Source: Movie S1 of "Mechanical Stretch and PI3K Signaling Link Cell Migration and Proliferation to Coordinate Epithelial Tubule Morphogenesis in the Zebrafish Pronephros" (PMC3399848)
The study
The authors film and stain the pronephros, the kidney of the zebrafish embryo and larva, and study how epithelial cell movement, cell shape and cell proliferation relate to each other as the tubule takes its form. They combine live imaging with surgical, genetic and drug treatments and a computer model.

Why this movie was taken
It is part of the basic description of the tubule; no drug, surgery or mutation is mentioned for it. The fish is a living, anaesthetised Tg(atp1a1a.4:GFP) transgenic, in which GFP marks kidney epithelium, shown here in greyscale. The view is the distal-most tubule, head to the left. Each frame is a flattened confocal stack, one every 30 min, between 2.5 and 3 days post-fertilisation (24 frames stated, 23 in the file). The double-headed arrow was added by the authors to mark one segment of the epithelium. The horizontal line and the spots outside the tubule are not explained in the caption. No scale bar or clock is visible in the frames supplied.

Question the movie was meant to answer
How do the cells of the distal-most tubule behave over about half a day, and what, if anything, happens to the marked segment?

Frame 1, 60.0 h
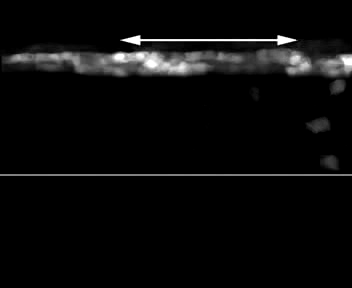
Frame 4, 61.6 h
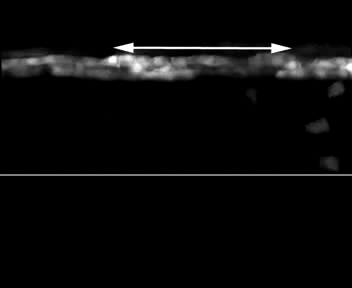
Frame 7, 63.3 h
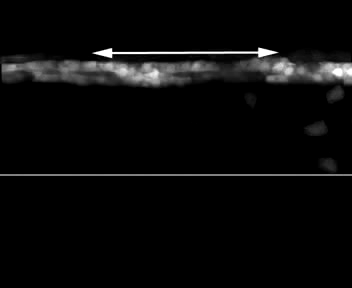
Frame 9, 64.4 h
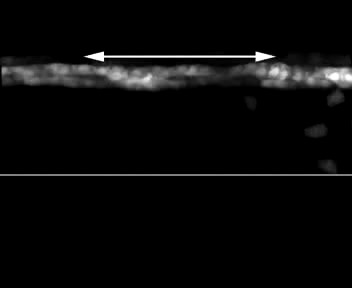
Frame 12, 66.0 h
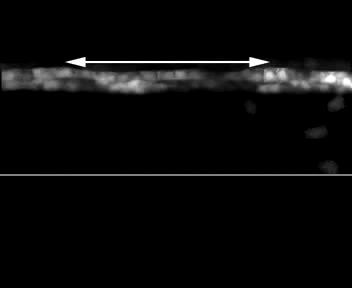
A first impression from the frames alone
One cell lags, is approached from behind, then jumps forward: stick-slip within a migrating epithelium. Frames: over the first 1.6 h the front bright cell advances only about a third to a half as far as the notch in the tube wall ahead of it and the brightest cell behind it. The spacing to that follower falls by roughly a quarter. Between 62.2 and 62.7 h the front cell makes its largest step so far and the spacing starts to reopen. A chain towed purely from the head should not contain a cell slower than both its neighbours. Inference: this cell, or its strip of wall, may grip the basement membrane more strongly and then let go, so local adhesion sets the pace as well as tension. Roll of the tube could move the two sides of the wall by different apparent amounts.

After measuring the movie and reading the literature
One kidney cell's lag-then-jump is probably ordinary
A bright patch in the moving zebrafish kidney tube does fall briefly behind its neighbours and then catch up, but this is one event, lags of similar size are not rare along the tube, and part of the "jump" probably comes from unevenly spaced movie frames.

Cells of the zebrafish distal tubule travel toward the head as a linked sheet. The first reader saw one bright cell fall behind the cells around it, then leap forward, and proposed that it grips its basement membrane and lets go. Nothing in the movie can test that: there is no adhesion or membrane label, and depth is flattened.

The motion is there, in one patch of one movie. Over frames 1-4 it moved 7 px while the notch ahead moved 20 and the brightest follower 14. Simulated tracking error is about 0.5 px, for rigid motion only. Whether it is one cell is open: a peak just behind also lags, and an automated survey did not flag the patch as slower than both sides.

The lag looks ordinary, with reservations. It is about 5 px, half a cell. About 16 of 163 local tracks in this movie lag as much, one of them this patch. Brief lags were flagged in 16 of 238 tracks here, 46 of 338 in Movie S13 and 838 of 4642 in S3. Mistracking, overlapping tracks, saturation and drugs inflate these rates, so they are upper limits. By frame 12 the patch has caught up.

The leap is partly shared. The three features beside the patch also made their largest step so far between frames 5 and 6, but seven others did not. The patch still moved 3-4 px more than its neighbours; by the narrowest measure this is in the outer 5% of 547 values. That speaks for a local event. Yet the patch stayed faster than the upper-wall median for all six following intervals, which looks like gradual recovery more than a single release.

Frame timing adds to the effect. Tube steps run short-long-long in 8 of 8 cycles (p = 0.0017), and 3 of 3 other movies lack this, though only S3 is a strong control. A tissue locked to the frame count is improbable, so uneven frame spacing is inferred; Methods state 15-30 min intervals. Bleaching did not confirm it. The reader's 'slip' falls on a long step after a short one. Uneven timing enlarges the jump but cannot create the lag relative to neighbours.

Two overlapping cells drawing apart remain possible: the patch is saturated to frame 5, then dims and shows an extra peak.

The paper reports average migration and stretch. Its model of random motion with pull and push between neighbours could give lag and recovery without special adhesion; I did not run it. A cell slower than its neighbours therefore does not by itself show local grip. One event, cause untested: low interest.

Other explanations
Probabilities overlap because several can hold together.
1. Stick-slip adhesion to the basement membrane, about 8%. For: slow, then 3-4 px faster than neighbours in one interval, an uncommon excess. Against: 1 event, no adhesion marker, catch-up spread over the next 6 intervals and not one release, adjacent features step too. Untested directly.
2. Two overlapping cells read as one, about 25%. For: saturated to frame 5, narrows, then dims, with an extra peak near x = 100 in frame 7. Against: a tracked template links frames 5 and 6 at r = 0.90.
3. Tube roll or shear between sides of the wall, about 15%. Against simple roll: follower height above the lower wall is 12-14 px in frames 1-6, and upper-wall features B, D and H do not lag with the patch. Shear in depth cannot be tested in a projection.
4. Mitotic rounding or a cell leaving the wall, about 5%. For: bright, then dimmer. Against: bright for five frames, no clear daughters.
5. Codec freezing, about 3%. For: block edges are visible and the patch edge sits at x = 112 in frames 1-2. Against: simulated compression gives about 0.5 px error.

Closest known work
Nearest is PMC3399848 (source, opened): same movie; reports average migration and stretch, and its model includes random motion with spacing correction. What it does not have: a measured lag of one patch, or the uneven cadence of Movie S1.
PMC4092191 (opened, passages): kidney tubule migrating after injury; inter-cell distance at start and end; no single-cell lag in those passages.
PMC13286361 (opened, passages): lateral line primordium stalls as a whole when integrin and laminin are both reduced; different tissue, no one-cell stick-slip in those passages.
PMC5507264 (opened, passages): speed fluctuations of MDCK and B16F10 cells in sub-confluent culture, not a tubule.
Not readable: the 2009 companion study (reference 12); the id I tried, PMC2613360, is not in the open collection. It may hold single-cell tracks, so novelty is limited by that gap.

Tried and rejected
Codec freezing as cause of the lag. Simple tube roll. Drift: two clear skin spots moved 2.4 and 0.8 px headward over frames 1-6, and a dim one 4.2 px; at 5-6 all moved 0.7-1.3 px. Drift is shared, so it cannot make a relative lag. My first version put drift at 1-2 px and called the large step shared by the whole tube; both are corrected here. Bleaching as a clock: negative. A first lag survey printed nothing and was rerun. Tracks F, I and K were window-dependent or unstable and are not counted. Folders other4 and other6, seen in a check, were not opened by me or used.

